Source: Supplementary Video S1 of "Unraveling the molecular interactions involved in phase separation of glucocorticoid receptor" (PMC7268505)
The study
The glucocorticoid receptor (GR) is a transcription factor activated by steroid hormones. The authors image fluorescently tagged GR in living cells, using ligands, chemical treatments and receptor mutants, to study how the receptor is organised inside the cell and which molecular interactions matter for this.

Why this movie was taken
It is part of the basic description of how the tagged receptor behaves when cells receive hormone. Human U2OS osteosarcoma cells transiently express wild-type GR fused to GFP (green; brightness reports the local amount of GFP-GR). They are treated with dexamethasone (Dex), a synthetic GR agonist; the series starts with the Dex addition. Single panel, one colour, confocal time-lapse, one image per minute for 19 min. There is no printed clock, and the file repeats many frames (about 22 distinct out of 95). No separate marker labels the nucleus or other structures. Scale bar 5 µm.

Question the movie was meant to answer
Does the distribution of GFP-GR within the cell change after hormone is added, and if so how, where and over what time?

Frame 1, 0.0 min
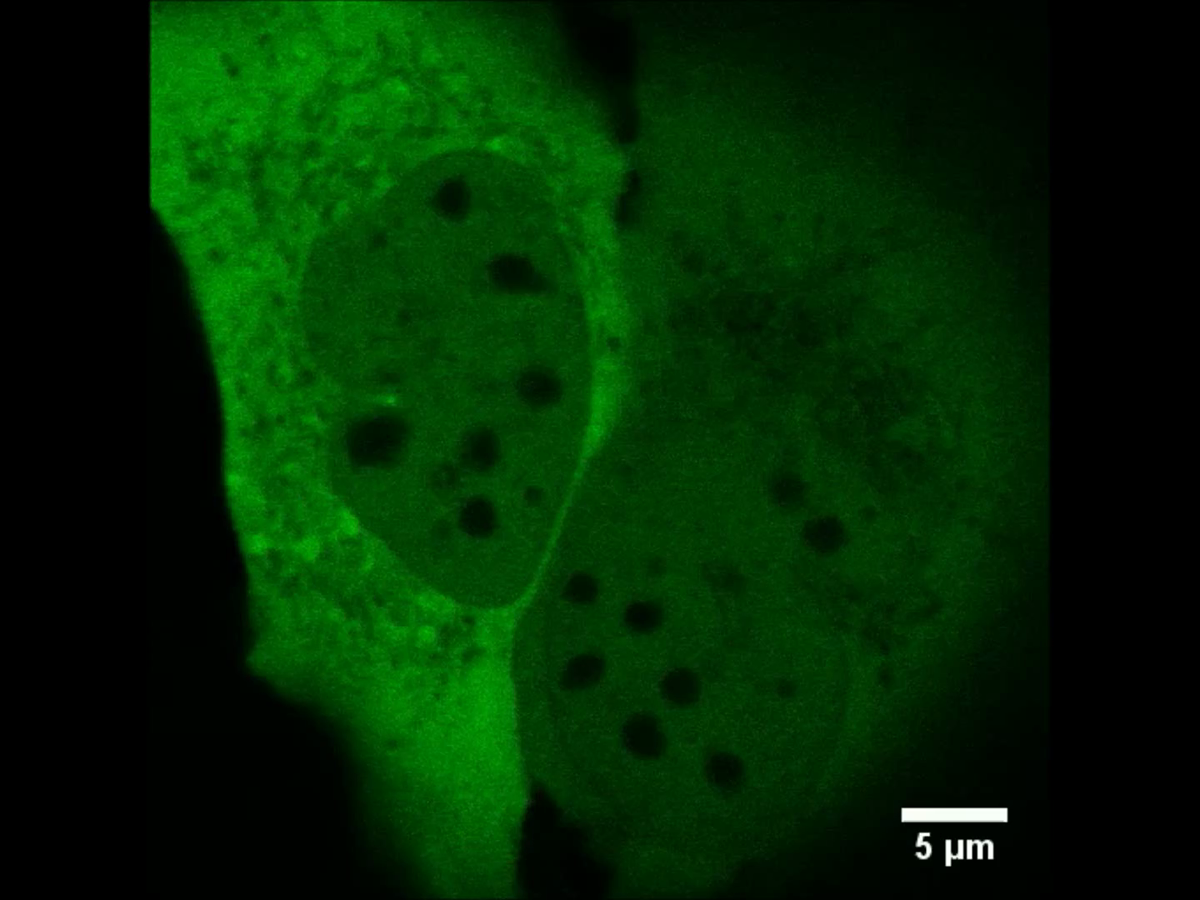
The glucocorticoid receptor (GR) in these two osteosarcoma cells is still largely in its hormone-free state. In other work, unliganded GR is held in the cytoplasm by Hsp90 and co-chaperones, folded so that it can bind steroid. Dexamethasone crosses the plasma membrane, binds the receptor and remodels that complex; importins then carry GR through nuclear pores to chromatin, where it regulates genes. The experiment asks whether, and how fast, hormone redistributes GFP-GR, both between compartments and within the nucleus.

In the more strongly expressing cell, GFP-GR is clearly concentrated in the cytoplasm and the nucleus is dimmer, so the nuclear envelope shows as a sharp concentration step. Small cytoplasmic gaps are probably mitochondria and vesicles that exclude the receptor. The nucleus is not empty: some receptor already sits there, spread smoothly through the nucleoplasm and left out of the round nucleoli. A small bright streak beside one nucleolus may be a fold of envelope carrying cytoplasm inward.

The neighbour expresses less GFP-GR, and its nuclear and cytoplasmic levels are nearly equal, so the two cells start from different balances. That could reflect different expression levels or chaperone occupancy; one frame cannot tell. Neither nucleus yet shows widespread receptor foci.

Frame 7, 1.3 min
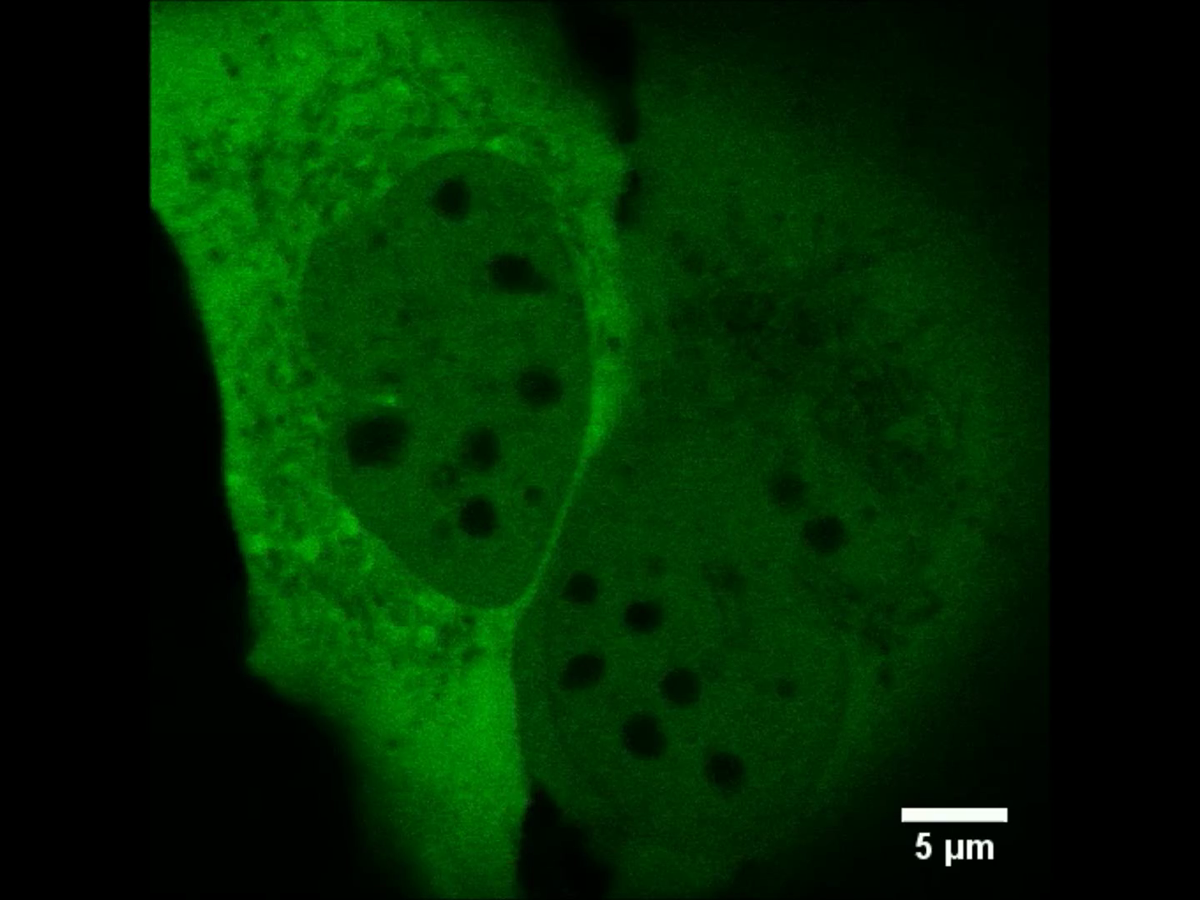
The movie gives no new information about GFP-GR here: it is still holding its starting exposure, unchanged down to the fine noise. The brighter cell's cytoplasmic receptor pool, the sharp step at its nuclear envelope and the neighbour's nearly equal compartments are therefore the starting state seen again, not evidence that receptor stayed put for a minute.

A real lag is still plausible. Dexamethasone must mix through the medium, cross the plasma membrane and bind, and the Hsp90 complex must be remodelled, before enough GR has been imported to change a large nucleus measurably. Binding itself is invisible here, so some receptors could already be liganded while still cytoplasmic. But whether import has begun in this first minute, and which step would limit it, cannot be read from a held image.

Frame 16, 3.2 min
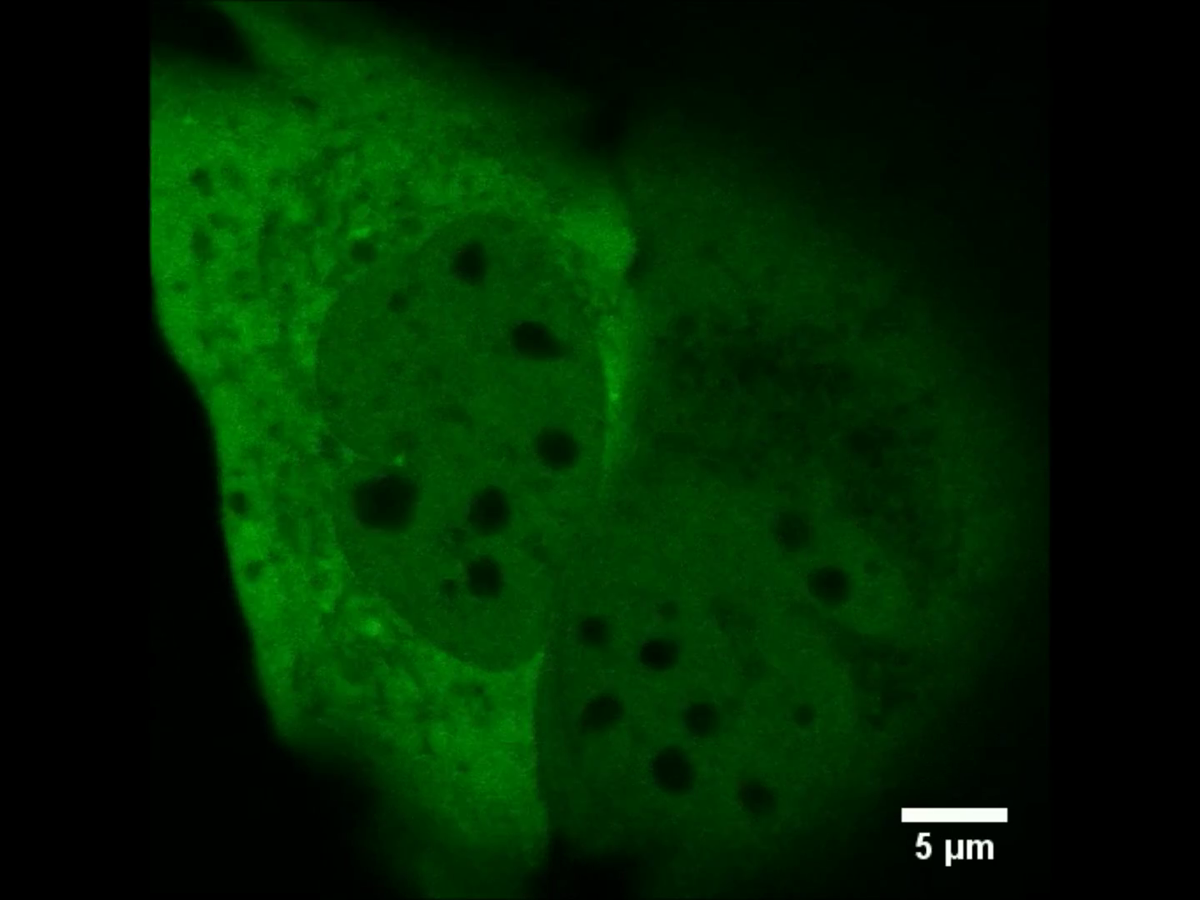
GFP-GR's balance has shifted toward the nucleus in both cells, probably because dexamethasone-bound receptors are starting to enter faster than they leave. This is the first new view since the starting image, so the shift happened at some unseen point within about three minutes, and the length of any lag is unknown.

In the brighter cell the cytoplasm has dimmed while the nucleoplasm has barely changed, lowering the step at the nuclear envelope: the nuclear-to-cytoplasmic ratio goes from about 0.65 to 0.73, and most receptor is still cytoplasmic. In the neighbour, whose compartments started nearly equal, the nucleus now stands visibly above the cytoplasm, again mostly because the cytoplasm dimmed. Its outline reaches around the two outlying nucleoli, so they probably lie in a lobe of the same nucleus or in a second one.

Because the nuclei have hardly gained signal, and the cells have moved with a probable change of focal plane, loss of cytoplasmic signal alone is weak evidence of import. That both cells changed in the same direction makes early import likely, not certain. The receptor remains smoothly spread outside the nucleoli, with no widespread foci, so any chromatin binding has not yet produced visible clustering.

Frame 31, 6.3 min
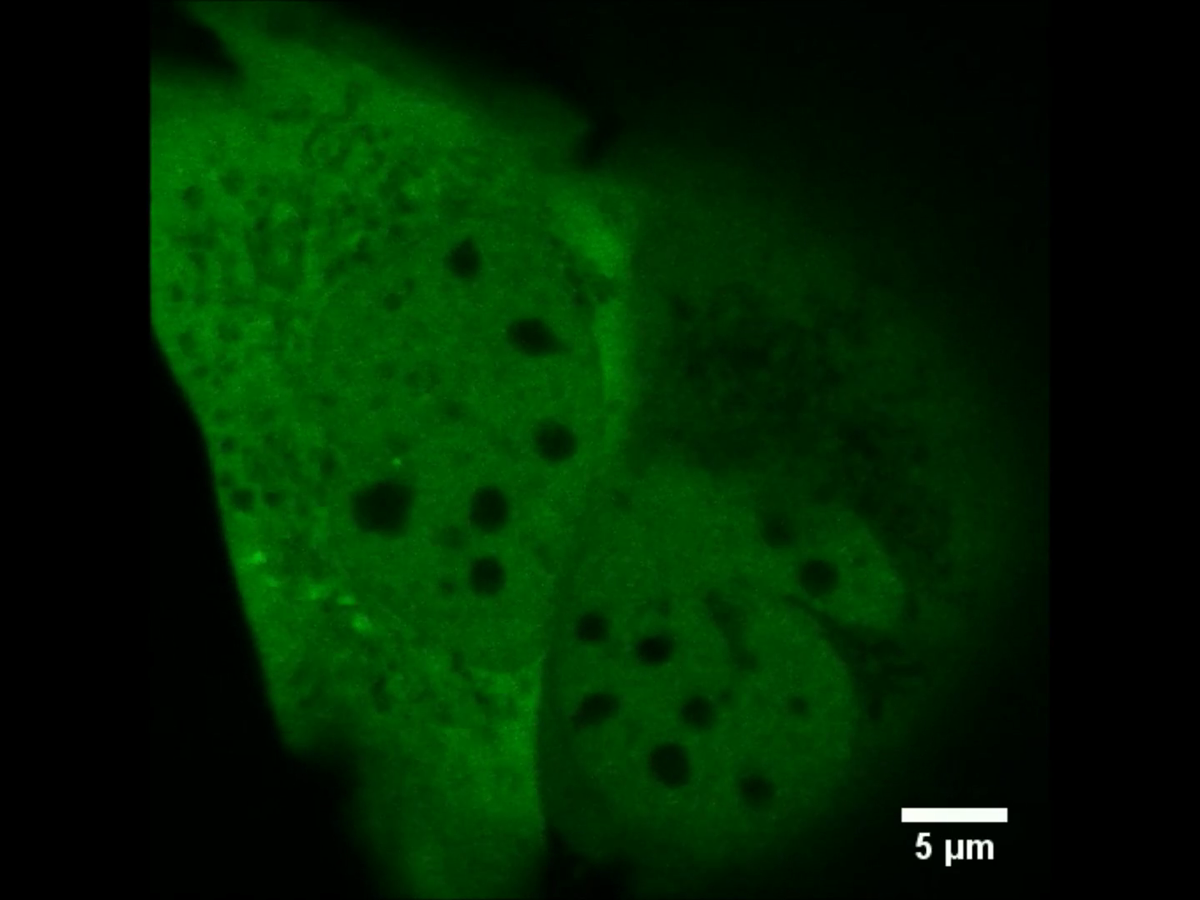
Net nuclear import of GFP-GR is now well under way in both cells. In the brighter cell the nucleoplasm has gained receptor while the cytoplasm lost it, step by step, until the two nearly match and the nuclear outline has almost vanished. A nuclear rise alongside a cytoplasmic fall is better explained by transfer than by bleaching or focal drift alone. The envelope itself is probably intact; it has only lost its concentration step.

The neighbour has passed equality: its nucleus now stands clearly above its cytoplasm, so receptor is being accumulated, not just evened out. GFP-GR is also too large to diffuse freely through pores, so importin-driven entry, perhaps helped by chromatin retention, is likely. Filling has also revealed clefts and lobes, favouring one lobed nucleus, though this plane cannot exclude two.

Nucleoli still exclude GR, and the nucleoplasm shows only faint graininess, no convincing widespread foci. A few bright cytoplasmic spots near the brighter cell's free edge remain unidentified, possibly vesicles or aggregates.

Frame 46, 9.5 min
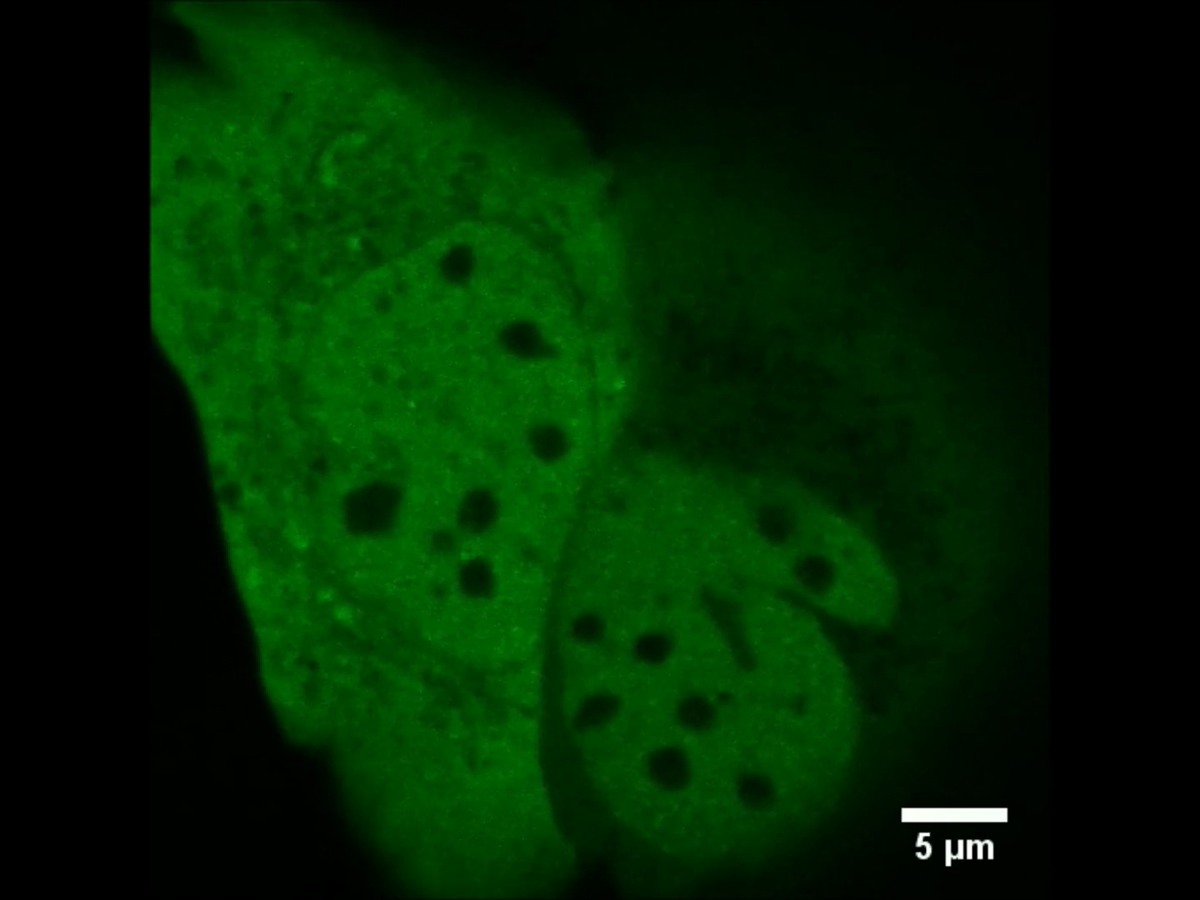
The brighter cell has now passed the balance point: GFP-GR is accumulating in its nucleus against the concentration step, as the neighbour's already was. Its compartments stayed matched until about 7.5 min, the nucleus edged ahead by about 8.5 min, and by 9.5 min the nuclear outline has returned with its contrast reversed, the nucleoplasm nearly a fifth above a dimmed cytoplasm. Organelles that exclude receptor from the cytoplasm could account for part of so small an excess, but not for the neighbour's nucleus, now about two and a half times its cytoplasm. Equilibration alone could not produce that, so active import, nuclear retention or both must be at work.

Since 3.2 min the nuclear-to-cytoplasmic ratio has risen by about the same factor in both cells, 1.6- to 1.7-fold. The brighter cell therefore crossed later because it started with more of its receptor in the cytoplasm; slower import per receptor is not needed to explain it.

The slit inside the neighbour's nucleus is now sharply receptor-poor, as expected of an envelope infolding filled with depleted cytoplasm, and the deep cleft again favours one lobed nucleus. Nucleoli still exclude GR. The nucleoplasm looks slightly grainier in both cells, with a few tiny bright points, possibly early clustering on chromatin, but this is barely above noise.

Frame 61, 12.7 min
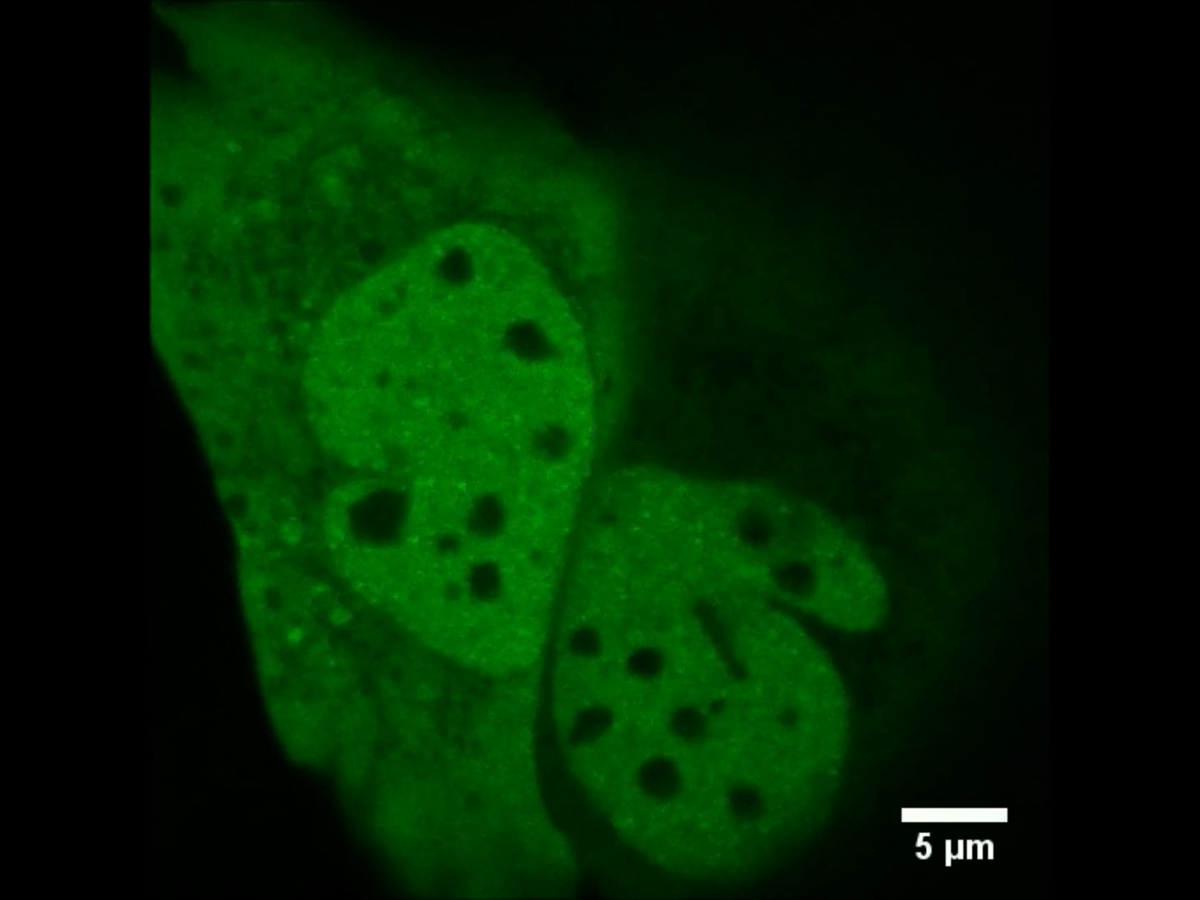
GFP-GR is now strongly concentrated in the brighter cell's nucleus. Over about three minutes its nucleoplasm has brightened by about a sixth while its cytoplasm has dimmed, turning the slight excess at 9.5 min into a clear step around the envelope, about 1.6 to 1. Continued import with nuclear retention explains this best. The filled nucleus also reveals an indentation beside its largest nucleolus, probably an existing envelope fold that was hidden while the compartments matched.

The neighbour keeps pace. Its nucleus gains by a similar fraction, its already dim cytoplasm goes on draining, and its nuclear-to-cytoplasmic ratio reaches about 3.5. Both ratios rise by about the same factor in this interval, so the two cells are probably importing at similar rates per receptor from different starting balances.

Inside both nuclei, GFP-GR is becoming unevenly distributed: fine bright points now dot the nucleoplasm, clearly above noise from about 10.5 min, while nucleoli remain excluded. Higher nuclear signal alone does not explain them: the neighbour's nucleus is now only as bright as the brighter cell's was at 6.3 min, when that nucleus was almost smooth. In other work, agonist-bound GR forms such foci in association with DNA and the coregulator NCoA-2 [PMC5524710], so these probably mark local receptor enrichment. The images cannot show whether they are sites of transcription.

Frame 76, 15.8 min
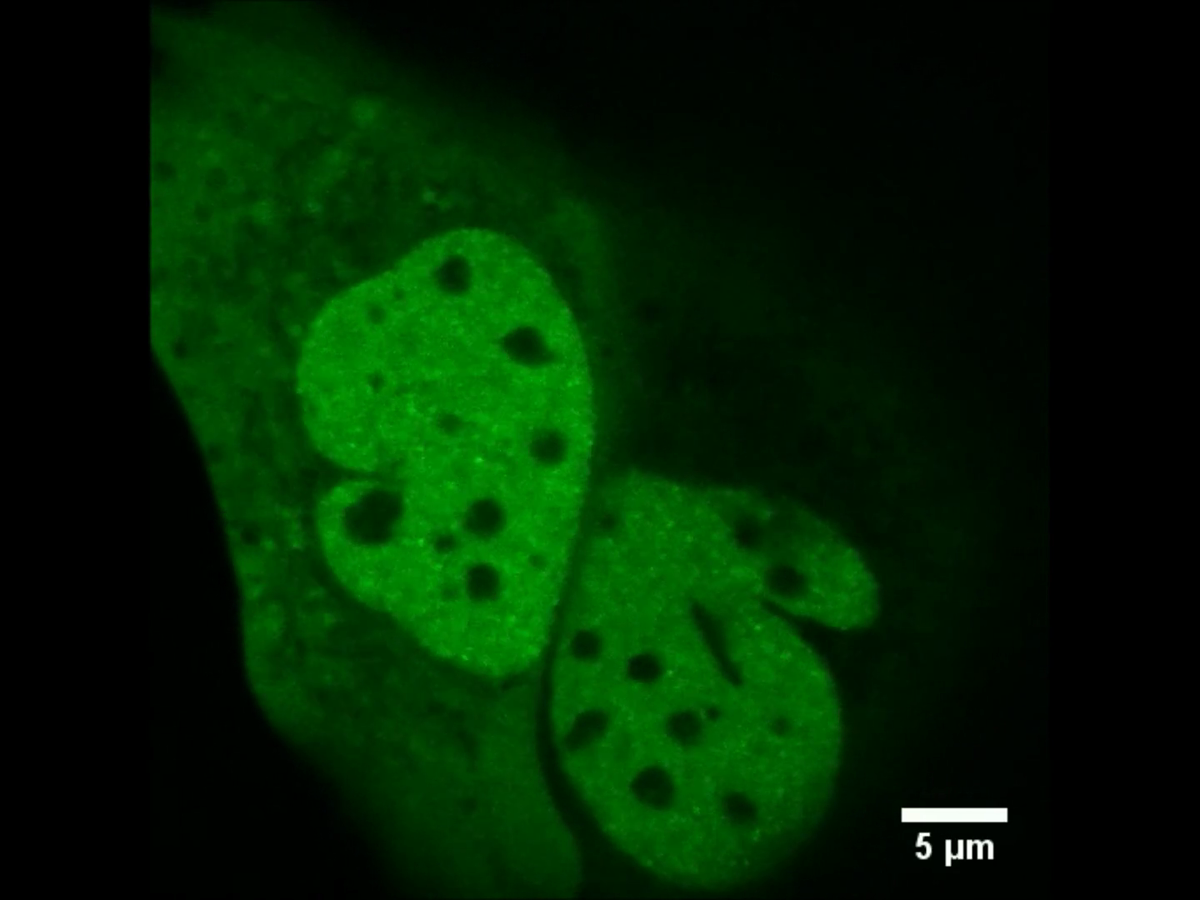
Both cells are still moving GFP-GR into their nuclei, with no sign of a plateau yet. In the brighter cell the nucleoplasm brightens through the interval while the cytoplasm dims, and by about 15 to 16 min roughly half the receptor in this plane is nuclear. The neighbour follows nearly in step: its nucleus gains by more than a tenth, its faint cytoplasm loses about a quarter of what remained, and its nuclear-to-cytoplasmic ratio climbs from about 3.5 to 5. A smaller cytoplasmic pool has therefore not stopped its import. Receptor entry plus retention still exceeds exit in both.

Fine foci are now more distinct across both nucleoplasms, including some close to the brighter nucleus's edge, and nucleoli remain excluded. The neighbour's dimmer nucleus has at least as many for its area. This strengthens the case for local receptor enrichment, probably through chromatin and coregulator binding. Individual points cannot be followed at one image per minute, so their lifetimes remain unknown.

The indentation beside the largest nucleolus now reads as a narrow, receptor-poor cleft running into the nucleus, supporting an envelope fold filled with depleted cytoplasm. Rising contrast explains part of its sharpening, but the nuclear outline has also changed, so a focal shift or slight nuclear reshaping probably contributes.

